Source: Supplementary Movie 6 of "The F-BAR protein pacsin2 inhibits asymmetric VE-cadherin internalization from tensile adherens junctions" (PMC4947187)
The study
The authors image cultured human endothelial cell monolayers to ask whether and how pacsin2, a protein that binds curved membranes, is involved in VE-cadherin-based junctions. They distinguish linear adherens junctions from focal adherens junctions (FAJs), which are interrupted junction fragments oriented perpendicular to the cell border and connected to pulling actin bundles.

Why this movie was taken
It is one of several live recordings pairing pacsin2 with different junction markers. Living human umbilical vein endothelial cells (HUVECs) express VE-cadherin-GFP (adhesion molecule marking the junctions) and pacsin2-mCherry. No drug treatment is stated. Left panel: VE-cadherin-GFP in grey; middle: pacsin2-mCherry in grey; right: merge, VE-cadherin green, pacsin2 red. Widefield microscopy, 63x oil objective, one frame every 30 s; the printed clock (min:s) runs from 00:00 to 28:30. No scale bar is visible.

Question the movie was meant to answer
How do VE-cadherin junctions behave over time, and where and when, if at all, is pacsin2 found relative to them?

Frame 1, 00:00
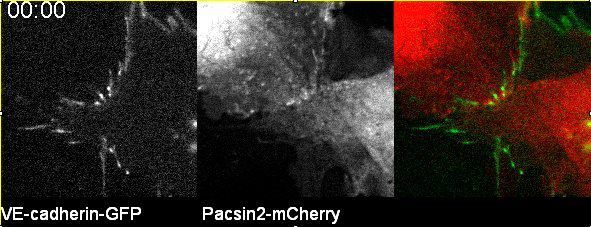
These endothelial cells hold each other through VE-cadherin, whose extracellular domains bind across the border while catenins couple its tail to actin. In endothelium generally, cortical actin running along the border supports linear junctions, whereas bundles pulling at an angle break the junction into focal adherens junctions and bend the adjoining membranes. Pacsin2 binds curved membrane through its F-BAR domain, so the recording asks whether it gathers where junctions are being pulled, and whether it comes and goes as they remodel.

At the start the contact between two pacsin2-rich cells already looks unevenly loaded. VE-cadherin forms a fairly continuous line along the upper border, but lower down it breaks into short fragments angled across the border, as expected for focal adherens junctions. The pacsin2-poor strip beside the upper border carries the same diffuse VE-cadherin signal as the lower cell, with no junction between them, so it is probably that cell's thin margin. Longer strands and a beaded row elsewhere suggest other stretched contacts, though actin is not labelled, so pulling is inferred. Much pacsin2 is diffuse in the cytoplasm, and its level differs greatly between cells, probably reflecting uneven expression. Against that background, pacsin2 concentrates in spots and short streaks beside the fragmented VE-cadherin, with thin streaks also near the upper border. Many VE-cadherin strands at the lower contacts lack obvious pacsin2, but the neighbouring cell there expresses little of the tagged protein, so its absence is hard to judge.

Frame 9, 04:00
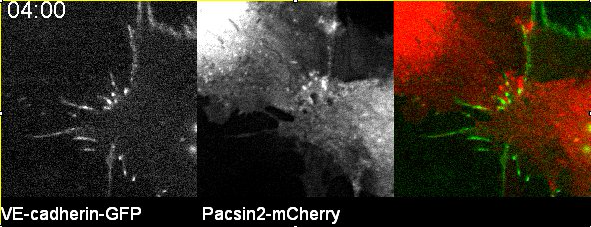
The contact between the two pacsin2-rich cells is being dragged toward the body of the lower cell, and pacsin2 gathers there as the junction deforms. The focal fragments and the long strand shift that way, and the far upper contact, where the lower cell's thin margin meets a neighbour without visible pacsin2, slides inward at a similar rate. The lower cell therefore seems to draw in its margin on several sides, probably by actomyosin contraction. Dark slits open in the pacsin2 signal by 01:30 and lengthen, with VE-cadherin strands still alongside; they may be intercellular gaps or uncovered parts of a low-expressing cell.

Pacsin2 does not simply persist: its spots dim at 00:30, brighten again at 01:00, dim by 02:00, then return from 02:30 and are strongest at 04:00. They lie mainly at the fragment ends facing the upper cell, on the trailing side, rather than coating the VE-cadherin uniformly. Pulled membrane there probably curves enough to bind the F-BAR domain. At the top of the upper border, another pacsin2 patch shrinks and re-expands. The long strand at the lower contact now carries a faint pacsin2 streak.

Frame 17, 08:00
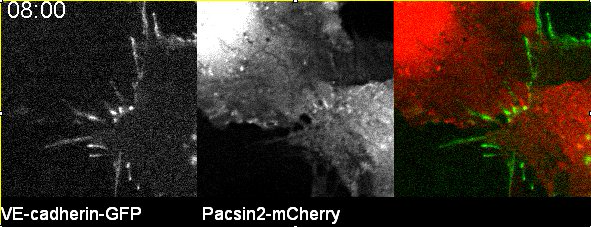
Pacsin2 turns over while the junction fragments it accompanies persist. The dense pacsin2 cluster thins by 04:30. From 05:00 pacsin2 reappears as fine, straight streaks running from the VE-cadherin fragments into the upper cell, and at 05:30 one is much longer than the fragments themselves. That long streak is gone by 06:00, leaving shorter streaks and then spots by 07:30. These streaks are probably narrow membrane folds or tubules on the trailing side: electron microscopy of similar pacsin2-positive junctions shows folded membrane reaching deep into the cell being pulled (PMC13404086).

The VE-cadherin fragments form a tighter row, and the lower strands keep shifting toward the body of the lower cell. The far upper contact keeps sliding inward too, drawing out short VE-cadherin pillars, so the lower cell's margin is probably still contracting. Meanwhile the upper cell's free-looking edge advances into the dark slit, reducing it to small holes, and by 08:00 pacsin2 spots line that edge. Pacsin2 is therefore not confined to the fragments. At the upper border, the thin pacsin2 streak fades and its patch swells until 05:30 and then shrinks, although VE-cadherin stays.

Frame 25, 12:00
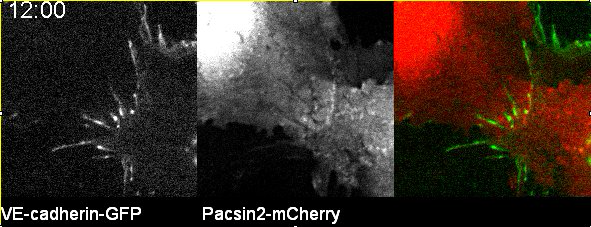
The upper cell closes most of the slit beside the focal fragments by pushing out its free-looking edge, and pacsin2 gathers there only briefly. Pacsin2 thickens into a folded patch by 08:30, outlines a protruding lobe at 09:00–09:30, then fades from it by 10:00 as the cell edge spreads on. Another bright clump at the remaining gap at 11:30 is gone at 12:00, when only small notches remain. This is probably lamellipodial ruffling, with pacsin2 on transiently curved or folded membrane, although overlapping membrane could also brighten the signal. Short, weak VE-cadherin dashes along part of this edge suggest that it already touches a neighbour barely labelled for either protein.

At the junction, pacsin2 spots brighten beside the fragments at 08:30–09:00, then a thin streak appears by 11:00, longer at 12:00, along the lower end of the upper border, where VE-cadherin becomes beaded and meets the focal fragments. That section may now be under strain. Higher on the upper border, a small hole opens from about 10:30. The VE-cadherin fragments persist in a fan and, with the long strand and the far upper contact, continue drifting toward the lower cell's body, so pulling apparently continues even as the neighbour spreads over the gap.

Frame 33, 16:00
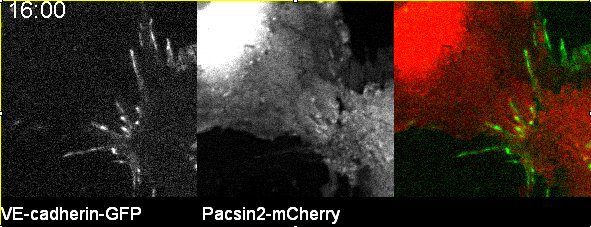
The junction opens a small gap where it looked strained. The pacsin2 streak along the lower end of the upper border persists at 12:30 but is lost by 13:30. Small dark holes then appear at that site at about 14:00, lengthening and joining into a slit by 15:30, where VE-cadherin is now weak or missing. This is probably an intercellular gap opened by continued pulling: the VE-cadherin fan and long strand still shift toward the lower cell's body, and so does the upper end of the border strand. Pacsin2 disappears first, but one sequence cannot show that its loss causes the opening.

Pacsin2 still flickers among the fragments, rimming narrow dark clefts around 13:30–14:30. Higher on the upper border, the older hole enlarges until 14:30, then has roughly halved by 15:30, when pacsin2 patches reappear beside it. The upper cell's free-looking edge meanwhile fills its notches; a cluster of pacsin2 spots flashes there at 13:00 and is gone by 13:30. The far upper contact is still drawn inward, and its VE-cadherin changes from a line into separate angled rods and a striated patch, so this border too is probably being pulled into focal junctions, with some membrane overlap.

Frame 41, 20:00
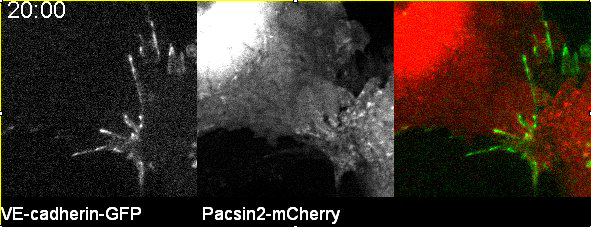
The gap beside the focal fragments fluctuates instead of running on into a spreading tear. It rounds up by 17:30, shrinks to a small hole by 18:00, then lengthens again by 19:30. Meanwhile a smooth, domed zone around and above the fan becomes more distinct in the pacsin2 signal. Its diffuse VE-cadherin stays near the upper cell's low level and below the lower cell's, so it is probably a smooth region of the upper cell itself, not the lower cell's lamella overlapping it.

The VE-cadherin fragments converge toward a common hub and the long strand shifts further that way. Below, paired strands become one tapered strand along a pointed pacsin2-containing process, consistent with sustained pulling. Pacsin2 still flickers beside the clefts, with a bright spot at one cleft's tip at 18:30 and 19:30. By 20:00 many spots fill the adjacent lower cell, possibly vesicles or ruffles, though focus may contribute.

At the upper contact, VE-cadherin stays in separate angled rods, and the straight strand below them keeps sliding toward the hub. A bright pacsin2 patch there at 16:30 is gone by 17:30; nearby, a lobe then spreads outward past VE-cadherin, with weaker pacsin2.

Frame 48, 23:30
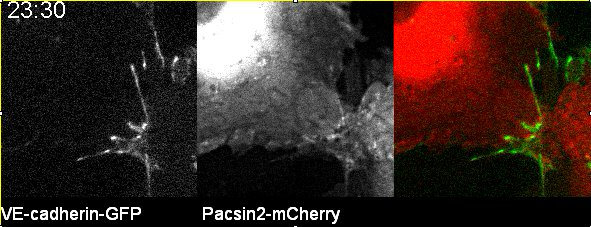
The pulled junction compacts while pacsin2 flares and fades at a free-looking edge some distance away. Along the upper cell's lower margin, pacsin2 appears as short streaks at 21:00, thickens into an intense folded band by 22:30, then spreads into a weak patch and mostly fades within a minute. The margin changes shape throughout, and only weak VE-cadherin dashes lie along it, so this is probably a membrane ruffle folding and flattening. Strong pacsin2 signal therefore appears away from the focal fragments, but it need not report curvature binding: in the study's companion recording of curvature-binding-deficient pacsin2[R50D], free edges that ruffle brighten as well.

At the hub, the VE-cadherin fragments persist and shorten or merge into hooked shapes, while the line above stays straight, as if taut, and slides further toward the hub. The pacsin2-lined clefts largely fill by 23:30, leaving spots at the fragments and a thin streak where that line meets the fan. The lower cell's spots also thin out.

Nearby, the outward lobe withdraws, and the lower cell's toothed, pacsin2-rich front pulls back into a smooth dome, opening a dark notch. The notch keeps the same diffuse VE-cadherin signal as the dome, so it is probably the lower cell's own thin margin, left in place as thicker cytoplasm withdraws.

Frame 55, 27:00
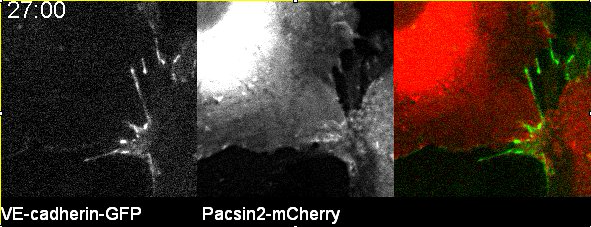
Pacsin2 returns to the pulled junction while the VE-cadherin there barely changes, again a fast-exchanging partner on a more durable adhesion. At 24:00 pacsin2 lines the taut strand where it meets the hub. From 24:30 short streaks fan from the fragments into the upper cell, and by 27:00 they form a dense brush, still on the trailing side. The fragments stay hooked and the long strand keeps moving toward the lower cell's body at nearly its earlier pace, but the upper contact almost stops sliding after about 25:00. Pulling therefore probably persists on the lower side more than on the upper. In similar endothelial junctions, pacsin2 at the trailing end accompanies lengthening or static fragments (PMC13404086), which fits this stable hub.

The pacsin2-rich front of the lower cell continues to withdraw. Pacsin2 patches flare within it around 24:00–26:00, then mostly disperse as its edge smooths, and the dark notch deepens toward the hub. Faint pacsin2 and diffuse VE-cadherin still fill most of the notch, as in the lower cell's thin margin, but a rounded spot beside the upper cell lacks nearly all pacsin2 and may be a real gap. At the far upper contact the striated VE-cadherin patch spreads back outward by 27:00.

The upper cell's scalloped lower margin becomes smooth by about 26:00 without another strong pacsin2 flare, suggesting ruffling has subsided.

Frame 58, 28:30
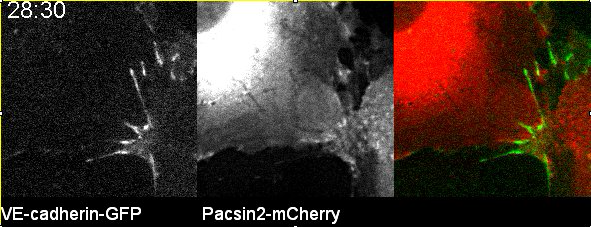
Pacsin2 peaks at the pulled junction and then partly moves to new sites while the VE-cadherin scaffold stays in place. The brush of pacsin2 streaks is brightest at 27:30, when a bright spot also forms where the taut VE-cadherin strand meets the hub. By 28:00 the brush thins and the spot becomes a thin streak along the strand's lower part; by 28:30 shorter streaks remain beside the fragments, with spots near the hub. The VE-cadherin fragments now look like straighter spokes radiating from the hub, as expected if tension is maintained.

A second pacsin2 site builds at the upper contact, beside the short, angled VE-cadherin fragments: a thin streak widens into a patch by 28:30. Weak pacsin2 signal also fills part of the dark notch on the upper cell's side, so a thin lamella is probably spreading there, perhaps folding as it goes.

Across the movie, pacsin2 returns repeatedly to the trailing side of pulled fragments, but also to free-looking edges. This fits brief recruitment to bent membrane at the fragments, whereas ruffle thickness could account for the edges. This movie has no loss-of-function comparison; elsewhere, depleting pacsin2 strongly increased VE-cadherin internalisation (PMC8110786).

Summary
These endothelial cells stay attached through VE-cadherin while the lower cell draws in its margin, probably by actomyosin contraction, although neither actin nor force was measured. At 00:00, a fairly continuous upper border leads into angled VE-cadherin fragments resembling focal adherens junctions. The fragments and the long strand shift steadily toward the lower cell's body, forming a fan by 12:00–16:00, then a compact hub by 23:30, with a straight, taut-looking strand above. The far upper contact slides inward from the start, splits into angled rods by about 16:00, and almost stops after 25:00.

Pacsin2 changes faster. It flickers beside the fragments and peaks at 04:00, forms streaks at 05:00–05:30, rims clefts around 13:30–14:30, and makes a dense brush that peaks at 27:30 and thins by 28:00. Meanwhile, the upper cell's margin fills an early slit by 12:00, and a probable gap beside the fan opens, shrinks and reopens between 14:00 and 19:30. The lower cell's pacsin2-rich front withdraws, probably leaving its own thin margin behind, because diffuse VE-cadherin continues unchanged into the dark notch.

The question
The movie answers this partly. VE-cadherin persists and reorganises over minutes, while pacsin2 comes and goes beside it, often within 30–60 s. Pacsin2 gathers repeatedly at the perpendicular fragments, mainly on the trailing, upper-cell side (00:00, 04:00, 05:30, 27:30), and more sparsely at 23:30. This supports recruitment at focal adherens junctions during remodelling. It is not exclusive: thin streaks appear along straighter VE-cadherin, and strong signal occurs at free-looking edges (08:30–09:30, 13:00, 22:30), which carry at most weak VE-cadherin dashes. Uneven expression limits judgement of which cell supplies it and where it is absent. Membrane curvature, tension and pacsin2's necessity were not tested.

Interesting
First, pacsin2 favours the trailing side of the fragments, perhaps because pulling folds the upper cell's membrane. I am fairly confident of the asymmetry, less of its cause here, since the upper cell's expression could bias it. Other work places pacsin2 at the rear of such junctions in the cell being pulled (PMC8110786), over highly folded membrane (PMC13404086). Actin imaging with correlative electron microscopy of this sequence could link single pacsin2 flares to single folds.

Second, pacsin2 flares on the upper cell's margin at 22:30, where VE-cadherin is weak. The flare is clear, but it may simply be thick, folded or overlapping cytoplasm: curvature-binding-deficient pacsin2[R50D] also brightens at ruffling edges in the study's companion movie. A ratio of pacsin2 to a cytoplasmic and a membrane marker would show whether any specific recruitment remains.

Third, the upper cell's body seems to advance toward the hub: its bright perinuclear zone enlarges, a dark oval, probably the nucleus, comes into view from about 18:00, and its lower margin moves forward. The upper cell may thus follow a contracting neighbour, and its migration may contribute to junction displacement alongside pulling. Confidence is low to moderate; nuclear tracking, traction-force imaging and laser cutting of junctional actin in either cell could separate them.

